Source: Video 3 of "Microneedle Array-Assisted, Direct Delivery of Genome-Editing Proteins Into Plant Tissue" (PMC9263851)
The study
The authors make comb-like silicon microneedle arrays, with needles lying in the plane of the chip, and test them as a tool for bringing genome-editing proteins into plant tissue (Arabidopsis thaliana leaf and soybean shoot apical meristem). They vary needle length, width, tip shape and spacing.

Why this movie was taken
It is part of the comparison of needle dimensions. A leaf of A. thaliana is held on a fixed sample stage and a motorised stage moves the array towards it and back. Here the needles are 60 µm long and 2 µm wide; all needles tested are 2 µm thick, with 30 µm between needles. By design, a needle has a rounded root (radius 10 µm) where it joins the array. The view is a single close-up panel with the needle coming from the top and the leaf at the bottom. No fluorescent marker or stain is described for this movie; colours are not a reporter. The plant line, frame interval and playback speed are not stated for it, and there is no scale bar or clock.

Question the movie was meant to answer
How do a needle of these dimensions and the leaf surface behave when the array is moved against the leaf?

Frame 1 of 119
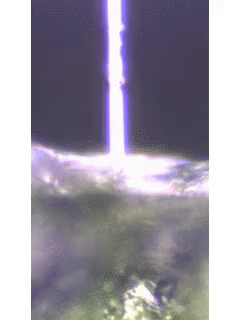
The leaf meets the needle with its epidermis, a sheet of living cells whose outer walls are covered by a waxy cuticle. In Arabidopsis leaves generally, turgor presses each protoplast against its wall and keeps that wall taut, while the vacuole fills most of the cell and confines the cytoplasm to a thin layer. A delivery needle must therefore pierce cuticle, cellulose-rich wall and plasma membrane, ideally without destroying the cell. The mesophyll, where most of the leaf's chloroplasts lie, is beneath; the greenish, blurred tissue deeper in view is probably part of it, although no cell outlines are resolved.

The experiment asks whether a silicon shaft 60 µm long and only 2 µm wide can load this surface enough to puncture it, or whether the wall yields and dimples, or the slender needle buckles first.

At this moment the needle already appears to meet the leaf. Its shaft is straight, so it shows no sign of buckling, and the epidermal surface beside it has no obvious steep dimple, suggesting little visible indentation. Glare hides the tip, so light contact, a tip already inside a cell, or simple overlap in projection all remain possible. Tip movement relative to the surface should separate them.

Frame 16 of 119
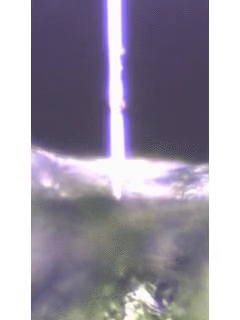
The needle travels past the leaf's outer edge much faster than the epidermis gives way, so it still loads the leaf only lightly. Marks on the shaft descend steadily, while the epidermal edge sinks by only about a fifth as much, nearly all of it late in the interval, and the deeper tissue moves little. A narrow tip comes into view against the bright surface layer and keeps pace with those marks, so the shaft transmits the push without visible buckling. Because the tip moves with the shaft, it is not a mirror image on the cuticle, which would move the opposite way.

Tracing this fixed spacing back suggests the tip already overlapped the leaf at the start. Its crisp, bright outline suggests that little or no tissue covers it, so it is probably sliding over the face of a tilted leaf and only begins to bear on the epidermis late in the interval. Entry beneath a clear epidermis could look similar, with the small tip breaching cuticle and wall while the turgid cells around it deform little. Neither membrane rupture nor sap leakage is visible, so puncture is open.

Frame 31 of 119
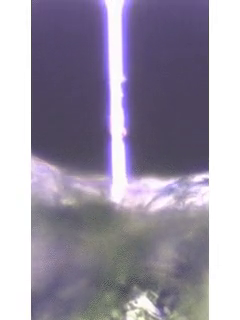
The epidermis now carries much of the needle's load and bends inward as a broad dimple. Beside the shaft, the surface sinks about two-thirds to three-quarters as far as the needle advances, roughly twice as far as the leaf edge farther away. The deeper tissue moves inward by about a third of the advance, much like that distant edge, so the leaf already yields partly as a body while the outer layers are pressed farther into compliant mesophyll. Darker creases appear next to the tip as the glare fades, consistent with the wall and cuticle tilting and straining there, although changed reflection contributes.

The tip at first advances with the shaft, then stalls and blurs while the shaft above keeps descending without bowing. Buckling is therefore unlikely: the end has probably passed into or behind tissue, hidden by the epidermis. Puncture is more plausible than while the tip lay sharp over the leaf face, but a deep fold could hide the tip equally well, and no sap escapes visibly.

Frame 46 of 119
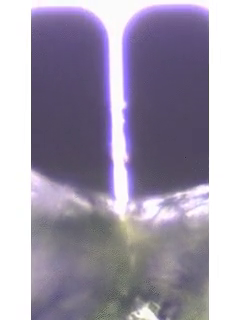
The leaf yields more strongly under the needle, both at its skin and as a whole. The epidermis beside the shaft sinks at least four-fifths as far as the needle advances, the leaf edge farther away about half, and the deeper tissue about two-fifths, up from a third. The dimple steepens into a V, so the epidermal walls are probably being stretched and tilted while the mesophyll and its air spaces take up load. The shaft transmits this force without visible buckling, though it leans very slightly more than at the start.

A yellowish glow appears inward of where the bright shaft disappears, first as a diffuse patch and then with a narrow, pointed streak along the needle's line. The streak's inner end lies within a few micrometres of where the tip should now be, judged from the fixed spacing between tip and shaft marks seen earlier. It is probably the buried tip, seen through pigmented tissue that absorbs blue light, which would support puncture. A lit crease running from the dimple's point, a reflection, or leaked sap could look similar. No sudden rebound of the epidermis marks a breach, so entry remains probable rather than proven.

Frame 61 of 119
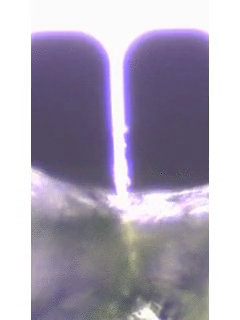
The epidermis has stopped following the needle and has recoiled, the strongest mechanical sign so far of puncture. The surface beside the shaft first keeps sinking, then within about five frames springs outward by about a quarter of all its inward travel, roughly 3 µm if the designed needle length is used as a scale, opening the V-shaped dimple into a shallower one. The deeper tissue and the leaf edge farther away recoil about half as far. The needle keeps its pace throughout, so this short episode gives it an unusually large gain past the surface.

Probably the stretched cuticle and wall gave way at the tip, or a snagged wall slipped past it, so the surrounding turgid cells and compressed mesophyll released stored elastic strain. Rat brain likewise rebounds when a microwire breaks its surface membrane (PMC8323825), though a leaf wall is a different barrier. A tip sliding along a crease, or the leaf slipping, could also relax the surface.

The yellowish streak grows clearer and its bright spots jump outward with the tissue. Its inner end gains less than the needle does, yet lies close to the expected tip position by the end, which fits a buried needle without proving one. The epidermis beside the entry also brightens broadly; flattened walls reflecting more light could explain this, as could leaked sap. Membrane rupture and cell survival cannot be judged here.

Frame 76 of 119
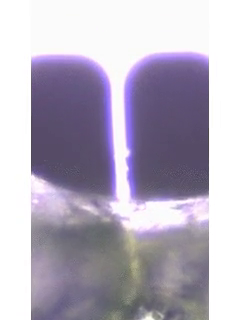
The leaf now gives way slowly as a unit while the needle slips past its surface, which fits a shaft sliding through an opening already made. The epidermis beside the shaft sinks steadily by only about a third of the needle's advance, against about four-fifths before the recoil. The leaf edge farther away and the deeper tissue shift inward by similar amounts, so the dimple hardly deepens. Friction from the wall gripping the shaft probably drags the leaf along, with resistance at the buried tip adding to it. No second rebound appears, and the exposed shaft shortens without buckling, though it leans a little more as the leaf shifts slightly to the side.

The brightest parts of the yellowish streak move inward with the surrounding tissue, but late in the interval a fainter extension grows beyond them, reaching tissue that the tip should just be entering. Spots fixed in the tissue do not count against a buried needle, because clearer and denser cells above it would reveal and mask the shaft at fixed places. A crease lengthening ahead of the needle fits too. Sliding behind a fold could still mimic entry, and no distinct sap drop appears.

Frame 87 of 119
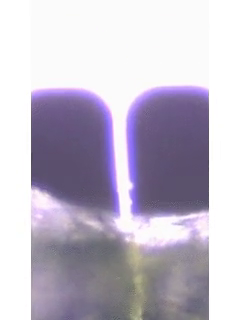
The leaf follows the needle more closely, probably because the shaft drags harder on the tissue around it. The needle's advance per frame doubles from the start of this interval, by a faster stage or coarser sampling, and the epidermis beside the shaft sinks by about half of that advance, up from about a third. The outer leaf edge and the tissue below shift by nearly as much, so the leaf is mainly pushed back or flexed as a whole and the dimple deepens only slightly. If the shaft is inside, more of its length lies against wall and mesophyll, which would raise friction; resistance at a buried tip, or the faster push itself, could contribute.

The needle still gains on the surface without buckling or a second rebound. The yellowish streak becomes continuous, and its inner end runs forward through the deeper tissue at the needle's own pace, reaching the place where the tip should be until it leaves the view. Its outer end stays with the leaf, as the point where a needle passes under the surface should. This is the best optical sign yet that the streak is the needle itself, inside or behind tissue and seen through it. A fold over the needle remains possible, and no separate sap drop appears.

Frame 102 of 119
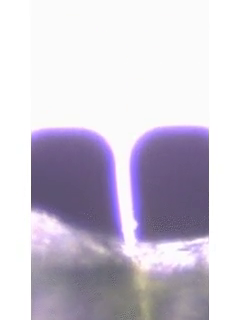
The leaf moves with the needle more than before, so less of each push goes into sliding past the surface. The epidermis beside the shaft now sinks by about two-thirds of the needle's advance, after about one-third and then one-half in the last two intervals. The leaf edge farther away, the outer end of the yellowish streak and nearby tissue shift almost as far, so the dimple barely deepens and the leaf mostly flexes or is displaced as one body.

Late in the interval the advance per frame drops back to half, yet the leaf's share keeps rising, so the faster push is not a sufficient cause. Probably the walls lining the opening grip a longer stretch of shaft, including its rough, spurred part, which is now close to the surface. Resistance from mesophyll at a buried tip, or a fold tightening around the needle, could do the same.

Marks on the shaft still close in on the surface, so the needle gains depth or overlap. The leaf also slides sideways farther than the needle's root does, and the shaft leans more in that direction with a gentle curve, so the moving tissue probably drags it over. There is no sudden buckling, rebound or distinct sap drop, and entry remains probable.

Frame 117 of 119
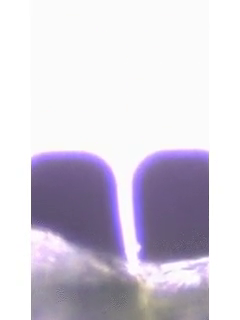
The leaf now travels almost locked to the needle, so penetration has nearly stalled and most of each push displaces or bends the leaf. The epidermis beside the shaft sinks by about five-sixths of the needle's advance, continuing the rise from one-third. The leaf edge farther away and the outer end of the yellowish streak follow nearly as far, leaving the dimple's shape almost unchanged. A small spur on the shaft still gains slightly on the surface, so slip has not quite ceased.

Probably the gripping wall and mesophyll, or resistance at the tip, now oppose further sliding more than the flexible leaf opposes being moved. The needle's rounded root remains clear of the visible leaf, so it is not doing the pushing here. The leaf, shaft and root all shift slightly sideways, and the leaning shaft keeps a gentle curve without buckling.

The slower advance continues steadily, with no reversal. Puncture rests on the earlier recoil, on continued slip, and on the yellowish streak whose inner end had kept pace with the expected tip before leaving the view. A fold is not excluded, and cell survival is unknown.

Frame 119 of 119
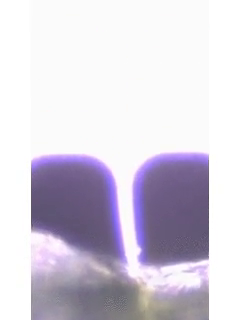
The leaf is still being carried inward with the needle, and the recording stops during this push. The epidermis beside the shaft, the leaf edge farther away and the needle's root all move by nearly the same small amount, and the spur on the shaft gains no measurable depth. This short step agrees with the near-locked state in my last note. Probably wall grip, or resistance at the tip, now balances the force that bends or displaces the leaf, although two frames cannot show that slip has ended.

Below its root the shaft keeps the gentle lean and curve built up as the leaf slid sideways, which fits mild elastic bending. It does not change here, so there is still no visible buckling.

Overall, the leaf dimpled, recoiled, let the needle slide and then moved with it, while a streak inside the leaf followed the expected tip. Puncture is probable, but without withdrawal a fold, the true depth and cell survival remain unresolved.

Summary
The Arabidopsis epidermis resists a needle with its cuticle, cellulose-rich walls and turgor, while softer mesophyll and leaf bending let it retreat. No clock or frame interval is given, so times are frame numbers.

The needle already overlapped the leaf at frame 1, and its sharp tip probably slid over a tilted leaf face at first. The epidermis then dimpled (frames 16-50), with deeper tissue moving inward too. In frames 50-55 the surface sprang back by about a quarter of its inward travel while the needle kept advancing, probably because stretched wall gave way or slipped past the tip. The needle then gained on the surface, which followed by only about one-third of its advance (61-76). That share rose to half, two-thirds and about five-sixths by frame 117, probably through friction or tip resistance, so the leaf was increasingly displaced as a whole. The needle's advance per frame doubled between about frames 77 and 97, but the share kept rising after it fell back. The recording ended during this push.

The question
The movie answers this partly. A needle 60 µm long and 2 µm wide pushes against the leaf without collapse or breakage, only leaning and curving gently. The 100 µm long, 1 µm wide needle in the paper's Supplementary Video 2 instead bows into a deep S. The leaf dimples (frames 31, 46), recoils (by 55), lets the needle slide past and finally moves almost with it (102-119).

Puncture is probable. Besides the recoil and slip, a yellowish streak inside the leaf ends within a few micrometres of the expected tip and advances with it through deeper tissue (frames 78-84). A fold over the needle is not excluded. The authors' caption calls this complete insertion. Using the designed length as a rough scale, however, only about 33 µm lies beyond the visible leaf edge at the end and the root stays clear. That is overlap, not measured depth. No withdrawal is shown, so the return stroke, any hole and cell survival remain unanswered.

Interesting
1. The leaf couples more tightly to the needle as insertion proceeds. Walls may grip a longer length of shaft, or the tip may meet firmer tissue. The trend is clear; its cause is uncertain. Force recording during insertion and withdrawal, at set speeds and with different tapers, would separate friction, speed and tip resistance.

2. The yellowish streak has bright spots that stay with the tissue while its inner end follows the expected tip. The simplest reading is the buried needle seen through pigmented tissue, with overlying cells acting as fixed windows. I have moderate confidence, since early on the glow ran a few micrometres ahead of the tip; a crease, compressed mesophyll or leaked sap may add to it. Confocal sections of a plasma-membrane reporter line, plus propidium iodide to mark damaged cells, could test this.

3. The shaft's lean grows from about 1 to 5 degrees as the leaf slides sideways farther than the needle's root. The leaf probably carries the embedded part over, perhaps because its surface is oblique to the push. The lean and the slide are clear; the cause is a guess. Imaging at set leaf angles, and over veins versus between them, would test it.

